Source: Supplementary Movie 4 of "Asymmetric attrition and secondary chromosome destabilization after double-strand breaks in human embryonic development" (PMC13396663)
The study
The authors inject Cas9 protein with guide RNA into the cytoplasm of thawed, donated human zygotes at the two-pronuclear stage to cut chosen chromosome sites. They film the DNA live, then take the embryos apart and measure chromosome content cell by cell.

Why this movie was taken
It belongs to the live-imaging series, which follows single embryos from the one-cell stage on day 1 to day 3. DNA is labelled with a live far-red dye (SPY650-DNA; SPY555-DNA was also used in the study), shown in grey. Light-sheet microscopy, one panel, maximum projection of a stack about 200 µm deep (2 µm steps), deconvolved. Images were taken every 5-15 min; the printed clock runs from 2.0 to 47.2 h (its zero is not stated). No scale bar. Cumulus cells around the embryo were very bright, and some were digitally subtracted. The guide RNA used for this embryo (Xp or 16q23.1 target) is not stated.

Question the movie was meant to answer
How do the nuclei and chromosomes behave through the embryo's successive divisions, and when does each division occur?

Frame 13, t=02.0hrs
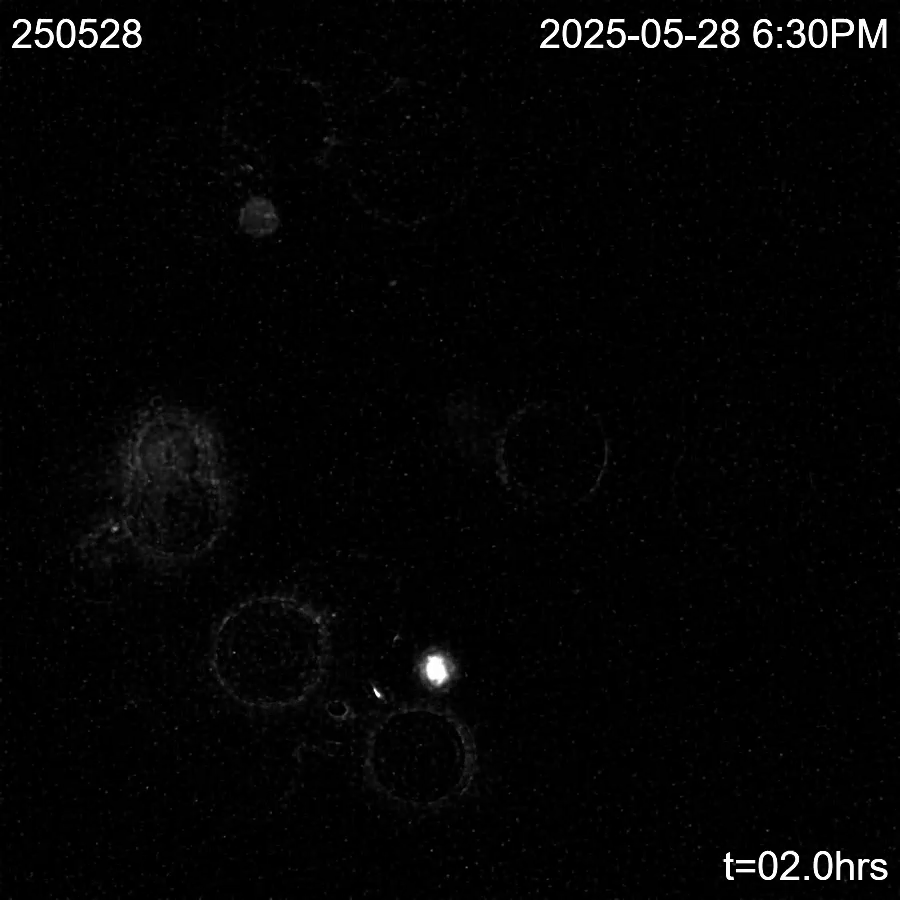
The subject is a human zygote, a single large cell in which the egg's and the sperm's chromosomes still normally lie in separate pronuclei. Both pronuclei replicate their DNA and move together. Their envelopes then break down, and the two chromosome sets meet on a spindle for the first mitosis. Maternal stores drive these early cleavages largely without embryonic transcription, and checkpoints are thought to be weaker than in somatic cells. Cas9 with guide RNA, injected at the two-pronuclear stage, should cut one chosen chromosome site. The experiment asks whether embryos carrying such breaks repair, arrest, or divide with broken chromosomes, which could leave lagging fragments or micronuclei.

At 2.0 h, the zygote is presumably in interphase: no condensed chromosome plate or separating chromosome sets can be seen. Nor can I identify a pair of pronuclei, probably because their DNA is dispersed through large volumes and the dye may still be entering. The compact, intensely stained body could be polar-body chromatin or a cumulus nucleus. The small bright sliver is left where a saturated, ragged cumulus clump has just disappeared, so it is probably a remnant of the subtraction rather than sperm DNA. The several faint rings outnumber two pronuclei; some may be residual cumulus cells or their outlines, so I would not assign them to the embryo yet.

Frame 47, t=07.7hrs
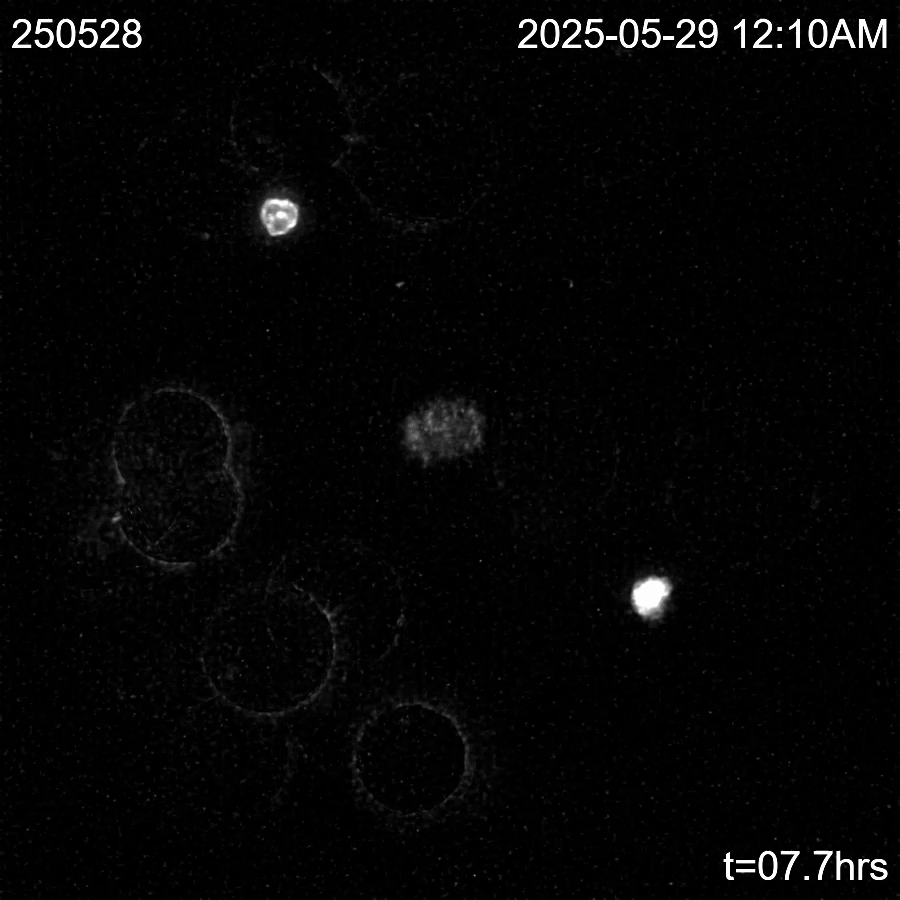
The zygote's own DNA is probably the central cloud, which has changed from a barely visible haze into textured chromatin. Its gradual gain in signal fits slow dye entry. Thread-like strands by 5.9 h and a flatter, elongated mass at 6.7 h suggest condensed chromosomes gathering on the first spindle, which would mean the pronuclear envelopes are already gone. By 7.7 h the mass is broader again without two sets parting, so I read no anaphase; the spindle may be turning or the chromosomes may still be misaligned. Better staining of interphase chromatin remains an alternative, and any Cas9 cut is invisible here.

The rings stay dark inside as this DNA brightens, so they are more likely cumulus-cell outlines or vesicles than pronuclei. The bright compact chromatin travels several of its own diameters by 4.9 h, then drifts little, as a loose polar body or cumulus cell might. The other small nucleus gains a bright rim and internal spots, probably heterochromatin taking up dye.

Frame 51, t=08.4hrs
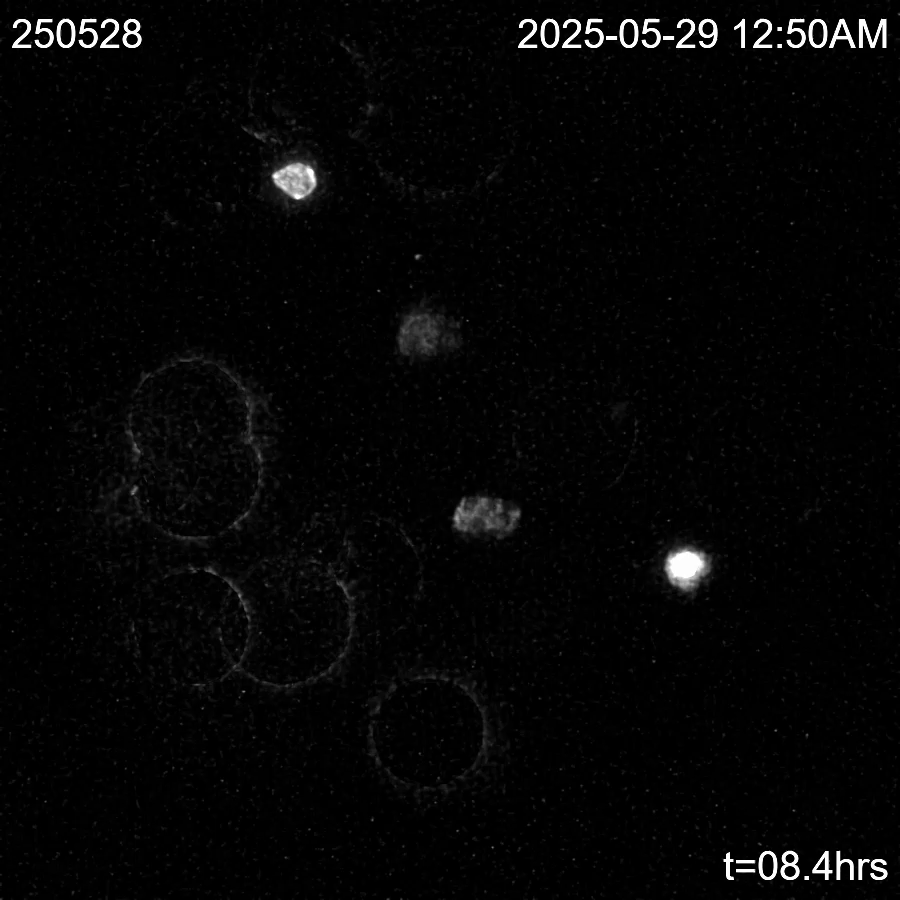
The zygote has begun its first division: between 7.7 and 7.9 h its condensed chromosomes split into two parallel, plate-like sets. This confirms that the central mass was mitotic, so the interphase alternative can be dropped; its broad shape at 7.7 h may have been a tilted plate or the very start of anaphase. Abrupt parting fits separase cutting cohesin once APC/C is active, followed by spindle forces pulling the sisters poleward.

The sets keep moving apart, with the largest step from 8.2 to 8.4 h. Spindle elongation, and possibly cytokinesis pushing the daughter cells apart, could account for that, although the unlabelled membrane hides any furrow. The neighbouring nuclei and rings also shift together then, so the embryo may be moving within its surroundings.

I see no clear bridge or lagging chromosome, but small acentric fragments could escape this faint dye signal. One set is dimmer by 8.4 h, perhaps because it lies deeper or is decondensing; nuclear re-formation is not yet evident.

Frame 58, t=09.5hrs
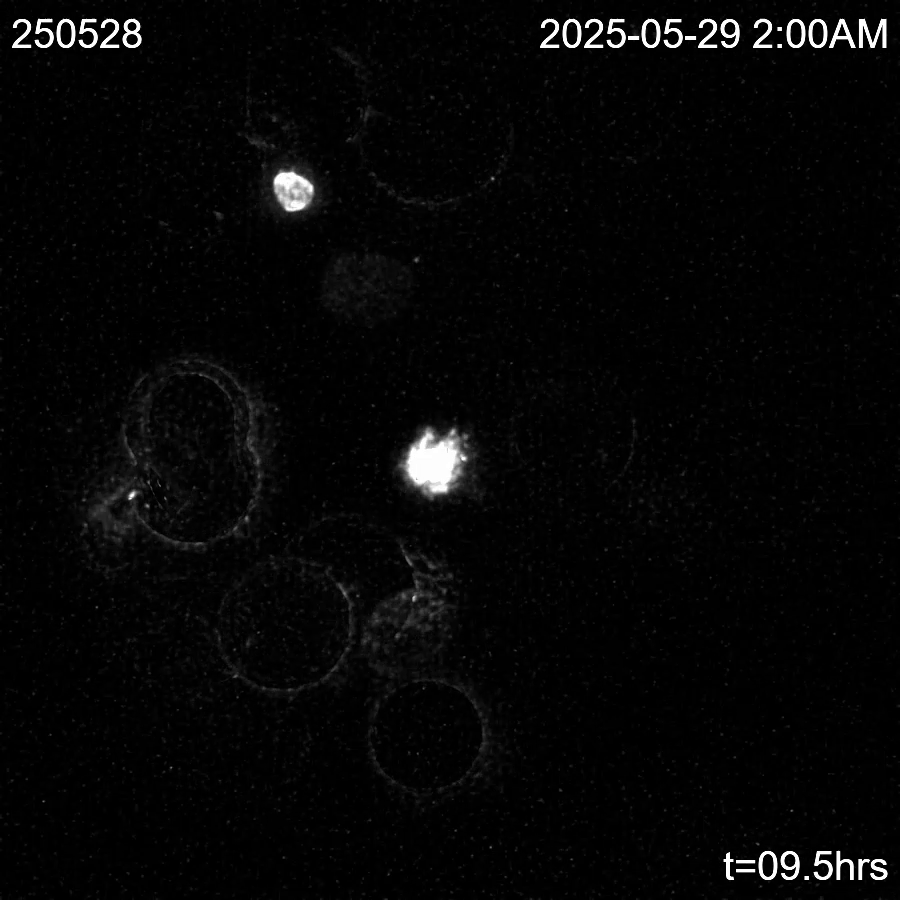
The embryo is leaving its first mitosis: both daughter chromosome sets are rebuilding interphase nuclei. From 8.5 h the plates round up, then swell and fade, most clearly in the daughter that was already dimmer. This supports decondensation as the reason for that dimming. As Cdk1 activity falls, nuclear envelopes probably close around the chromatin and import inflates them, spreading the same DNA through a larger volume.

The two nuclei also end up much farther apart, with the larger displacement in the brighter daughter. Late spindle elongation and cytokinesis probably separate them, though no furrow can be identified. A small, dimmer lobe sits against the earlier-decondensing daughter at 8.5 h and looks detached at 8.7 h, before it becomes too faint to follow. It may be DNA that is being wrapped separately, the way a micronucleus starts, although clipping by the cumulus subtraction is also possible. The strand beside the brighter daughter follows a neighbouring ring, so it is more likely a membrane or cumulus process than a chromatin bridge.

The saturated, ragged bodies come and go abruptly, probably as cumulus cells are intermittently subtracted. The earlier compact body vanishes likewise, leaving a faint outline, which favours a cumulus cell over a polar body.

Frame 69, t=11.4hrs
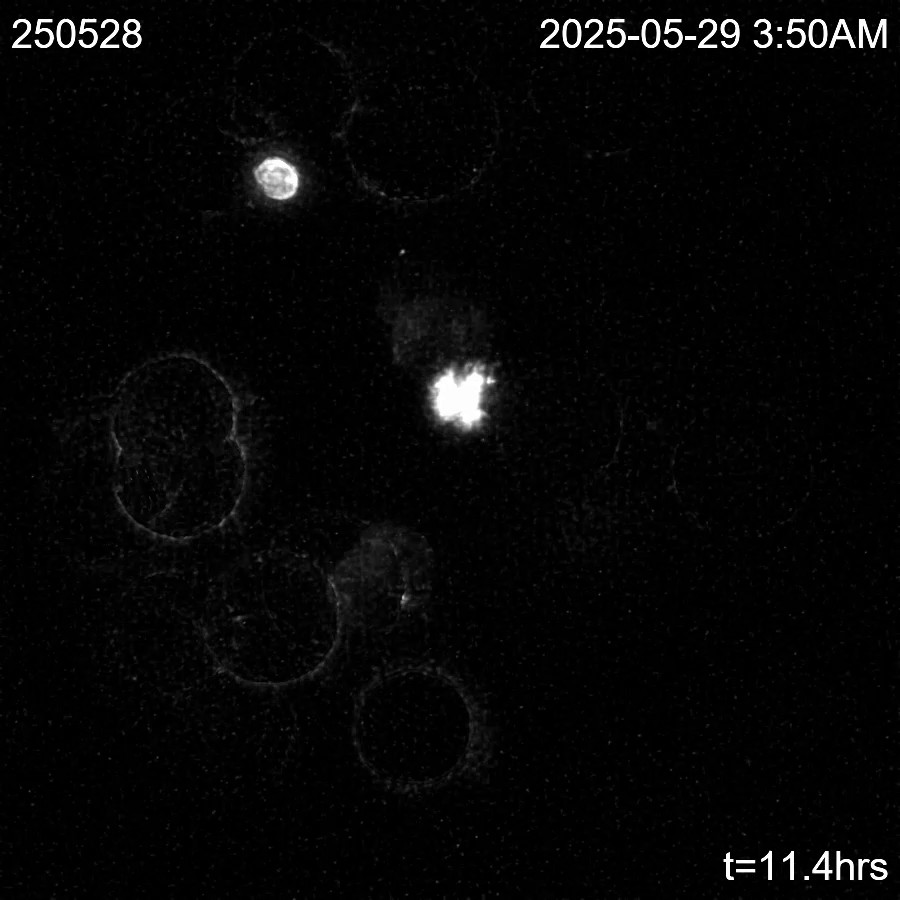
Both daughter nuclei are now in interphase and are moving toward each other. They persist as large, pale, roughly round areas of dispersed DNA, and the later-fading daughter loses its coarse texture, so its decondensation has caught up. The gap between them shrinks by about a quarter, mostly through the steady travel of the more distant nucleus from the cumulus drift. This is probably recentring after telophase, with microtubules and dynein pulling each nucleus from near the old spindle pole toward the middle of its blastomere. DNA replication has probably begun, but this signal cannot show it.

A faint bulge of DNA appears against that travelling nucleus from about 10.9 h and moves with it, so a separate small nucleus or a lobe is possible. A tiny bright speck first sits at the nucleus's edge but is left behind as it moves, shifting only with the surroundings, so debris or a cumulus fragment fits the speck better.

The saturated body is replaced by a ring, then returns nearby, so the rings are probably subtraction residues of bright cumulus cells rather than simply vesicles or membranes.

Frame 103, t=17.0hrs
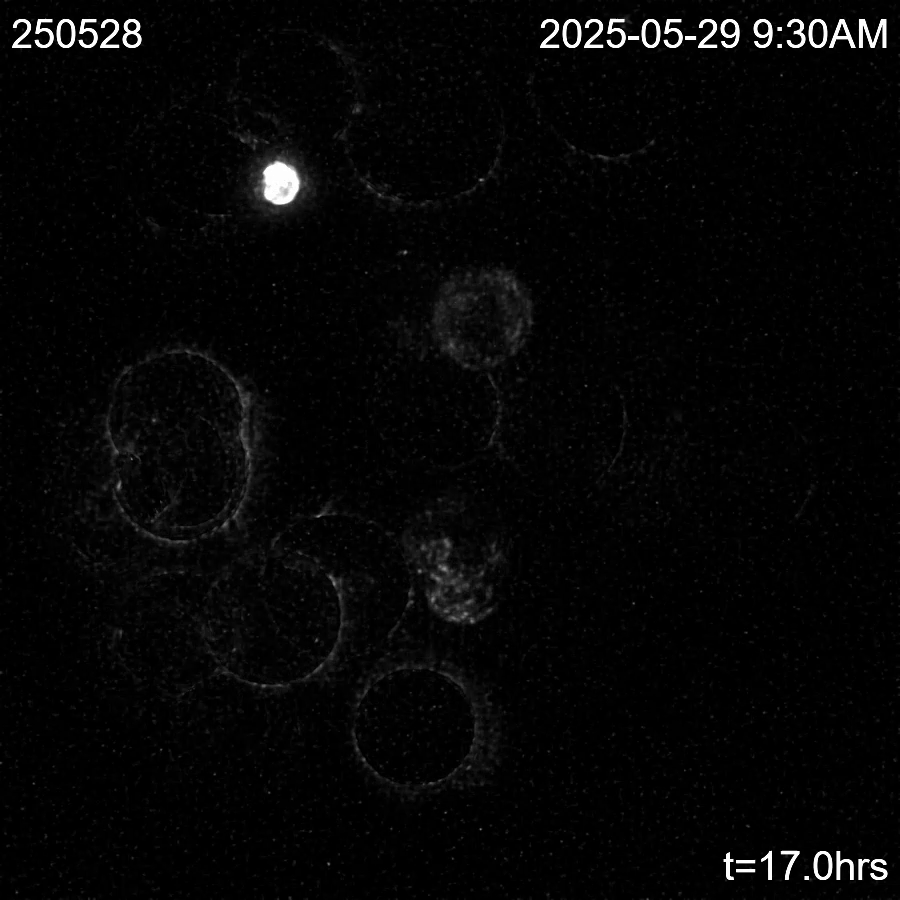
The two-cell embryo is still in interphase of its second cell cycle, but the sister nuclei now look different. By 13.2 h one becomes a well-defined sphere with a brighter rim, as expected if chromatin lines the envelope around a paler interior, perhaps nucleolar precursor bodies. The other, nearer the cumulus rings, is less regular, with a bright lobe and a dimmer one, so it could be lobed or two overlapping nuclei. Its DNA grows patchy from about 14 h and forms coarse clumps by 17.0 h, about nine hours after anaphase. This may be early condensation before mitosis, with one blastomere ahead of its sister, but damage is also possible. Neither has formed a metaphase plate.

The nuclei close up slightly further until about 14 h, then the rounder one moves away again, so the convergence ends. The speck stays behind, supporting debris. A faint patch keeps its place beside the rounder nucleus from 12 to 17 h as that nucleus travels about half its own diameter past the rings. That makes a micronucleus or small accessory nucleus more likely than background. Extra nuclei are common at this stage in other human embryos (PMC11199590).

The small bright nucleus outside the pair shrinks and loses its internal pattern as it brightens, consistent with a cumulus cell or polar body becoming pyknotic, although continued dye uptake could contribute.

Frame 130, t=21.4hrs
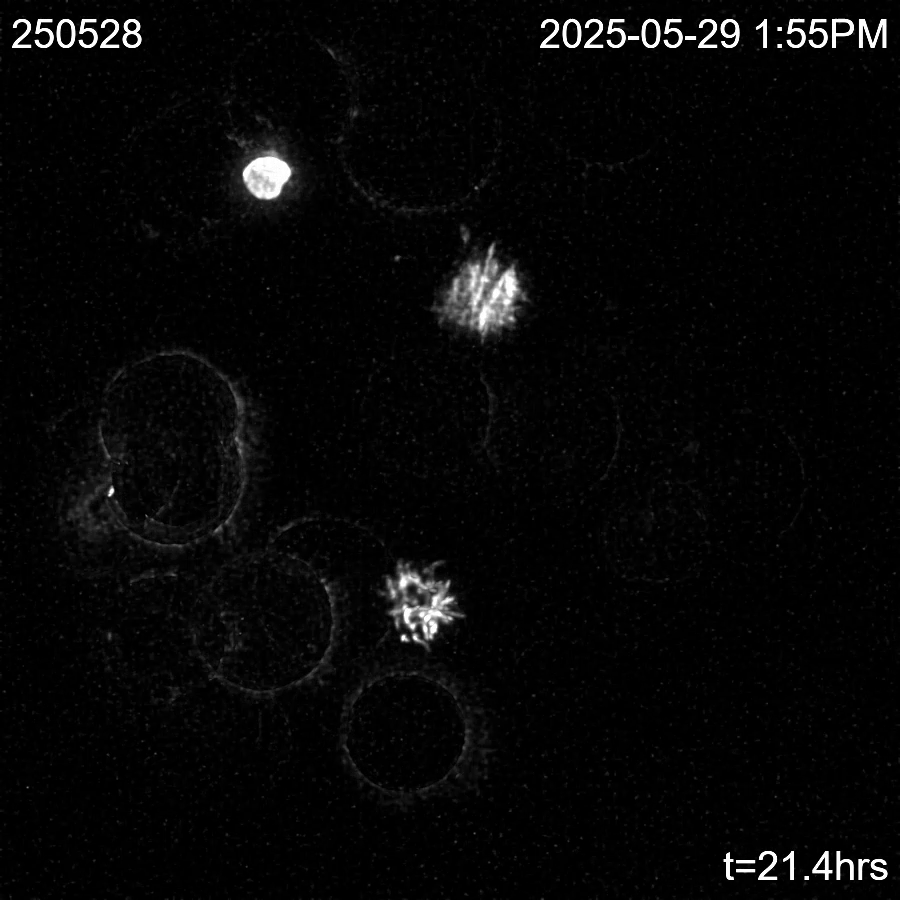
Both blastomeres have now entered their second mitosis, about 13.5 h after the first anaphase. The nucleus near the cumulus rings condensed first, forming distinct threads by 19.0 h while its sister's DNA was still diffuse. Yet the sister overtakes it while the record skips from 19.0 to 20.8 h. By 20.8 h the sister's chromosomes have already left their round nucleus for a compact mass, whereas the leader's threads still lie in a rounded, two-lobed outline at 20.9 h and collapse together only by 21.1 h. Early visible condensation therefore did not mean early envelope breakdown; the leader's long prophase could reflect slow Cdk1 activation, or a delay from damaged DNA.

At 21.4 h the leader's chromosomes form a compact rosette with arms pointing outward, as in prometaphase seen along the spindle axis. The sister's are long, roughly parallel bands, probably chromosomes still gathering on a plate.

The sister's suspected micronucleus condenses as well. At 20.8 h a pale clump and a few rods lie apart from its main mass, and by 21.1 h the clump has joined it. In other human embryos, multiple nuclei in a two-cell blastomere likewise gather on one second spindle (PMC11199590). A small fragment stays just off the chromosomes, perhaps descended from a body that brightened beside this nucleus by 18.5–19.0 h.

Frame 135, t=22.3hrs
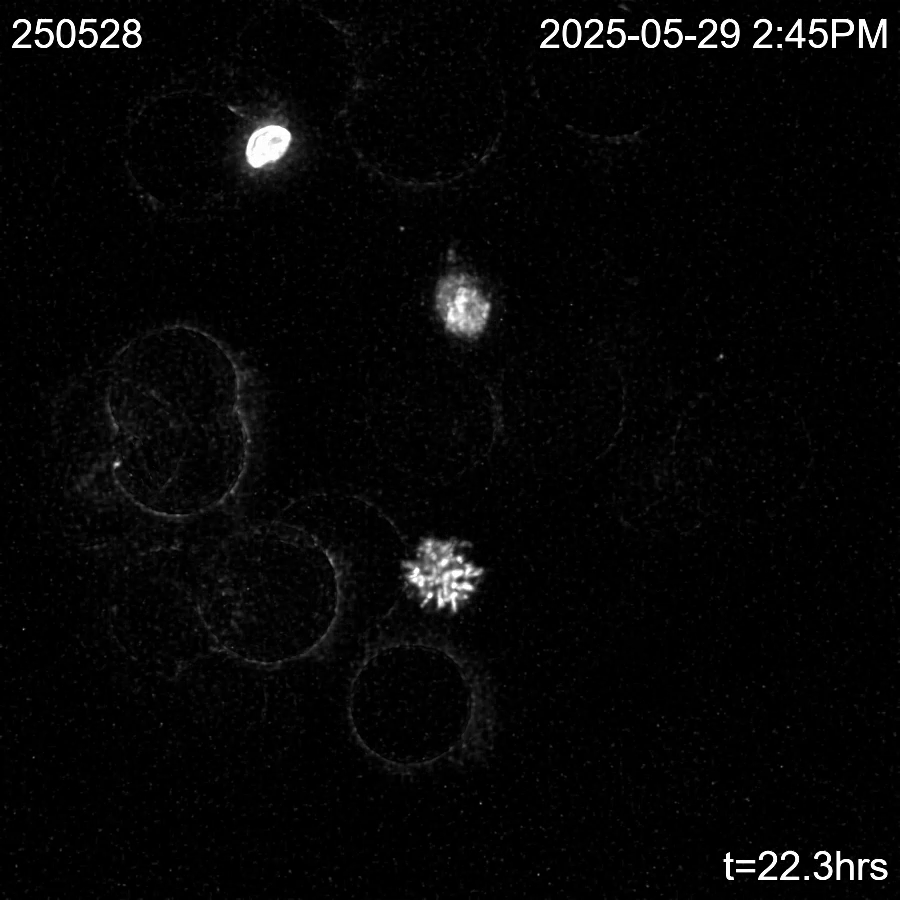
Both blastomeres are still working through their second mitosis, and neither shows two resolved chromosome sets. In the sister of the early-condensing cell, the chromosomes gather from a broad, streaky mass into a rounder one of about 60% of its area, mostly after 21.8 h. The streaks were therefore probably long condensed chromosomes in prometaphase, and motors and microtubules are probably drawing them together on a spindle. The compact mass at 22.3 h could be a plate seen obliquely, or two sets already parting along the viewing axis and superimposed.

The early-condensing cell keeps a rosette of short, distinct chromosomes whose open centre fills in, as if a plate were forming face-on. Unattached kinetochores may be holding the checkpoint on, but its duration does not yet prove a damage-induced delay.

The fragment travels with the compacting chromosomes while a separate speck shifts with the rings. That favours DNA inside this blastomere, perhaps a micronucleus or unaligned chromosome, over debris; a Cas9 origin remains untested.

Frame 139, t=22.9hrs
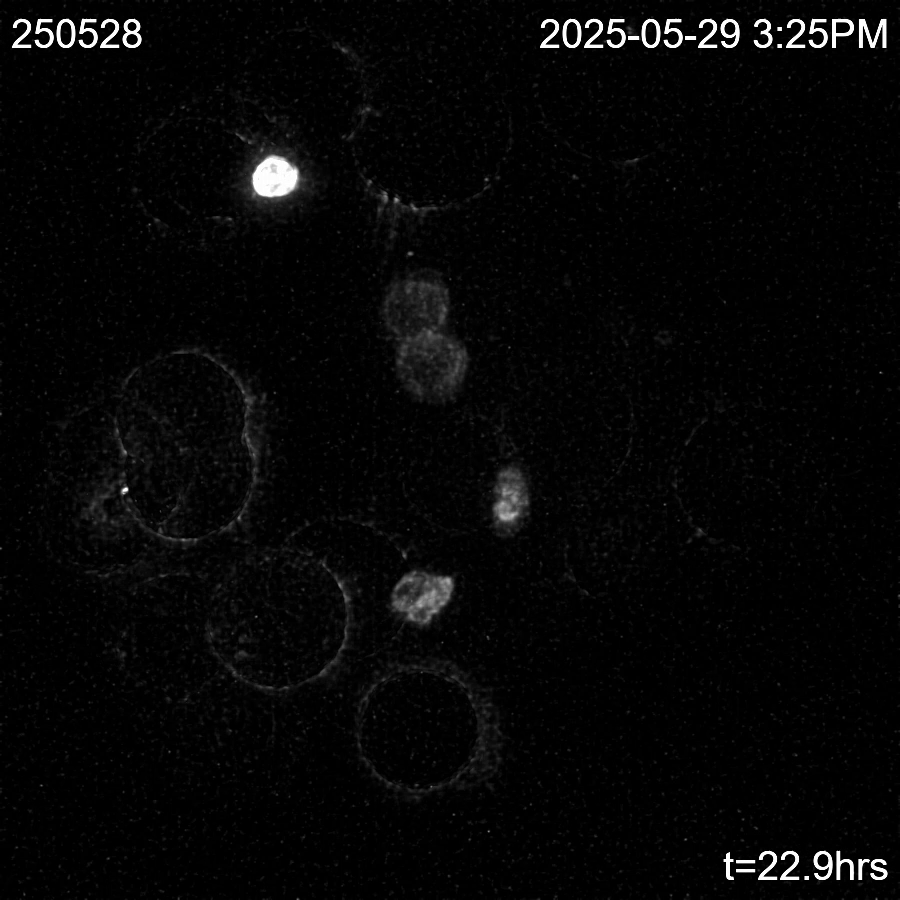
Both blastomeres have now segregated their chromosomes, giving four sets, and the one that condensed later finished first. By 22.4 h its mass resolves into two smooth-textured, touching sets; they lose about a third of their brightness by 22.6 h and swell into smooth, round nuclei. The leader's chromosomes reach that stage only some 20–30 min later, so this sister probably began anaphase before 22.3 h along the viewing axis, with its two sets superimposed.

The leader's rosette tightens into a disc of dots, splits between 22.4 and 22.6 h, moves apart quickly, and fades by 22.9 h as the chromatin decondenses. It needed roughly 1.5 h from the collapse of its nucleus to anaphase, no longer than its sister, whose chromosomes were already compact at 20.8 h. Its late finish thus reflects a long prophase more than slow checkpoint satisfaction; a Cas9 break is only one possible cause.

The two paler nuclei touch in projection and their alignment turns, probably because they lie at different depths in rearranging daughters, though failed cytokinesis remains possible. The fragment is no longer distinguishable: it may be hidden or incorporated. I see no clear bridge.

